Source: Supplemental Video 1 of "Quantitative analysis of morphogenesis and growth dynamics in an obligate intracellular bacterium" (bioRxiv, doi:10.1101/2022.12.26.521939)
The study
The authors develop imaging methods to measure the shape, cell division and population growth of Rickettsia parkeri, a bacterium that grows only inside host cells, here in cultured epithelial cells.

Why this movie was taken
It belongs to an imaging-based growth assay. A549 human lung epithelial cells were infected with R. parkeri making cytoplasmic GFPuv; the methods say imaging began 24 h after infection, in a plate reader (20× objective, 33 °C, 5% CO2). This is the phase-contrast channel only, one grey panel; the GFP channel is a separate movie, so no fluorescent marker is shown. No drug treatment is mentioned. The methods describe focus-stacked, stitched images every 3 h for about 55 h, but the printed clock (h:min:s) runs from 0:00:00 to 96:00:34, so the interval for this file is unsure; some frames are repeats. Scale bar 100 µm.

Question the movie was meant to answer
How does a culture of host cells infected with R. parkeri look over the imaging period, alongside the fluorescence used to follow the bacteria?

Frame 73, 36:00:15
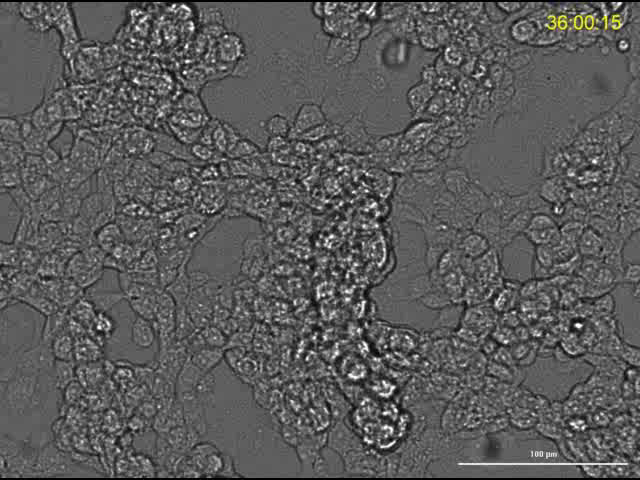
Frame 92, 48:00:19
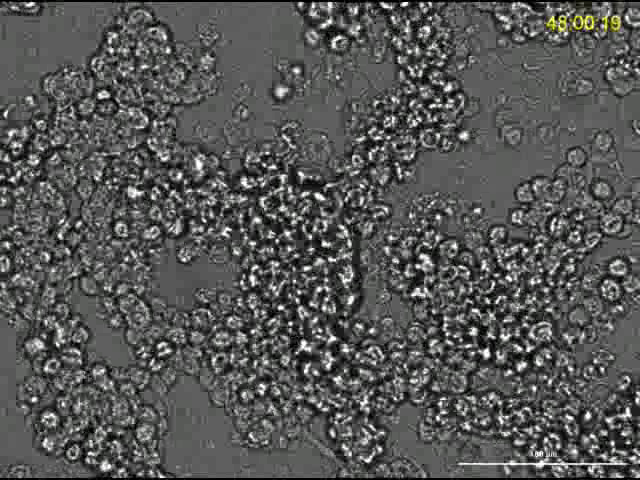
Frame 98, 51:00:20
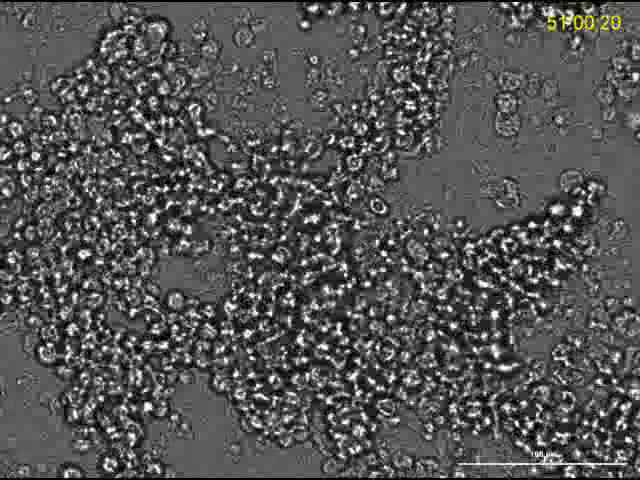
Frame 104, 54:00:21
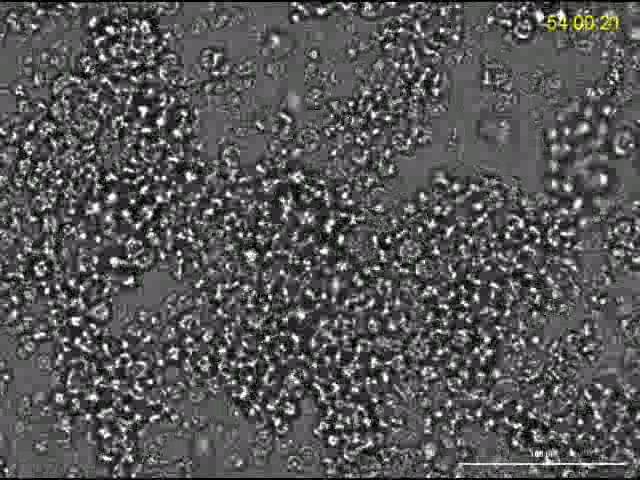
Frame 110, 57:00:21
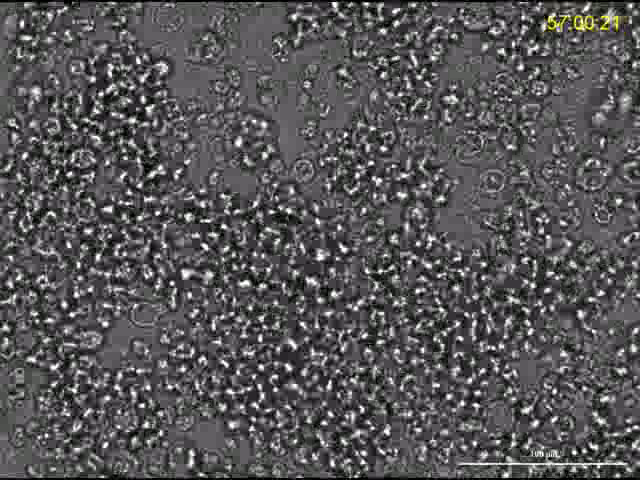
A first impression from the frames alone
Host rounding is spatially ordered: bridge, mound and right side first, left-hand sheet last. Seen: at 36 to 39 h a few bright or rounded cells appear in the right-hand cluster and along the upper-right bridge. At 42 h rounding is clear on the bridge, mound and lower right while the left side still holds flat cells. At 48 h the left side still has paler, broader cells, and by 51 h these too are small and refractile. A purely uniform trigger such as exhausted medium would not by itself predict this order. Inference: the delay of several hours could reflect infection foci of different age or load reaching a tolerance limit, or cell-to-cell spread. The first regions are also thick or under tension, so crowding or weak anchorage could set the order instead. One field sampled every 3 h cannot separate a travelling front from a patchy start.

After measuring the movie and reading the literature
Infected host cells round in patches, not together
Host cells infected with Rickettsia round up patch by patch over about ten hours, and in the one sister movie that could be matched to its fluorescence film, cell clumps that had gained more bacterial signal by 36 h changed more by 48 h than equally thick clumps with little signal.

Host cells carrying R. parkeri do not all round at once. Between about 39 and 51 h flat sheets turn into packed, small, refractile cells, patch by patch. In the main movie the bridge is rounded by 42 h while parts of the left sheet are still broad at 45-48 h. Timed against its own earlier baseline, the bridge turns at 39.5 h, the mound at 42.7 h, lower right at 43.9 h and left at 45.9 h. Earlier than the left median are 9 of 9 bridge tiles, 15 of 19 mound tiles and 26 of 30 lower-right tiles.

The stronger wording, right first and left last, does not hold. With a second measure there is no left-right trend, and a thick left cluster is among the earliest. Most lags are no longer than the 3 h between images, and the mound was already bright and thick at 24 h.

What sets the order? The main movie cannot say, because it could not be aligned securely with its fluorescence film; plausible placements give partial correlations from about zero to -0.35 for half-rise. Video 3 aligns well, and Supplemental Fig 3A shows the same field with paired fluorescence. There, across 9 clumps, signal gained by 36 h ranks with later change (rho 0.90) while thickness does not (-0.15). One piled-up island with little signal barely changes through 57 h. In well-covered tiles, 27 of 39 high-signal and 12 of 39 low-signal tiles turn early, but among thick tiles the difference is small (21 of 29 v 6 of 10). After allowing for thickness and coverage the link is modest (-0.31), and by the second measure it is not distinguishable from chance (-0.14). The clumps were boxed after the fluorescence had been seen. So load is the favoured cause in one well, and is inferred. The bridge, thin and apparently low in signal, does not fit and hints at tension, but it is one strand.

There are no uninfected wells, death dye or spread-defective mutant. A travelling front is not favoured; a shared trigger is not fully excluded.

The paper prints the matching patches in Supplemental Fig 3A without, in the passages read, describing or measuring them; it plots whole-well totals. That figure is labelled Vero whereas the video legend says A549, so the host cell is uncertain. Foci and plaque-like killing by rickettsiae are known. What is left is a modest local comparison of load and rounding time: a new case of a known kind.

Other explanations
1) Thickness or crowding, optical or real (about 15%): early texture strongly predicts threshold crossing (rho -0.74 main, -0.79 Video 3), partly by construction, and GFP itself follows texture (0.69 at 36 h). Against: clump rise unrelated to texture, main half-rise hardly related (-0.22; covered tiles -0.18, p=0.056). 2) Tension or weak anchorage of narrow strands (about 15%): fits the bridge, one strand, untested. 3) Travelling front by cell-to-cell spread (about 5%): separate regions begin at about the same time and there is no threshold x or y trend in the main movie; local spread between images not excluded. 4) Uniform trigger such as spent medium (about 5% alone): cannot be excluded without uninfected wells, and could look patchy where anchorage varies, so the first reader's argument against it is weak; the low-GFP island that stays unchanged to 57 h counts against it in Video 3. 5) Drift, splice, focus: not the whole cause, since the order survives registration; focus stacking and compression limit single-cell reading.

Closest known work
PMC11796396 (opened by keyword), nearest: R. parkeri spreads between A549 cells, forms discrete infected foci at 2 days and plaques in Vero at 5 days; same bacterium and candidate hosts, but low MOI and no rounding time set against local load in the passages read. That timing comparison is what is left as new. PMC3203148 (opened by keyword): lytic plaques of R. conorii enlarging over hours; local host killing, other species and question. PMC9257086 (opened by keyword): Listeria-infected MDCK domains mound and die through mechanics; offers the tension rival. Abstract or title only: PMC11838505 (Listeria foci imaged over time), PMC6748135 and PMC7794043 (Chlamydia host death). Seven searches found none mapping rounding time on local load for R. parkeri.

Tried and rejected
Unregistered texture threshold as main measure: contaminated by stage jumps and thickness. Flipped, rotated and wrong-well templates as controls: Video 3/4 true match 0.58-0.76 v at most 0.50 for flipped or rotated; Video 1/2 only 0.41-0.44 v controls up to 0.44 (wrong well, rotated), so insecure. Other filters moved the main-movie match to an unrelated place, so no load claim is made for it. The main-movie null-window results in a check are set aside for the same reason. BFP pair not measured.

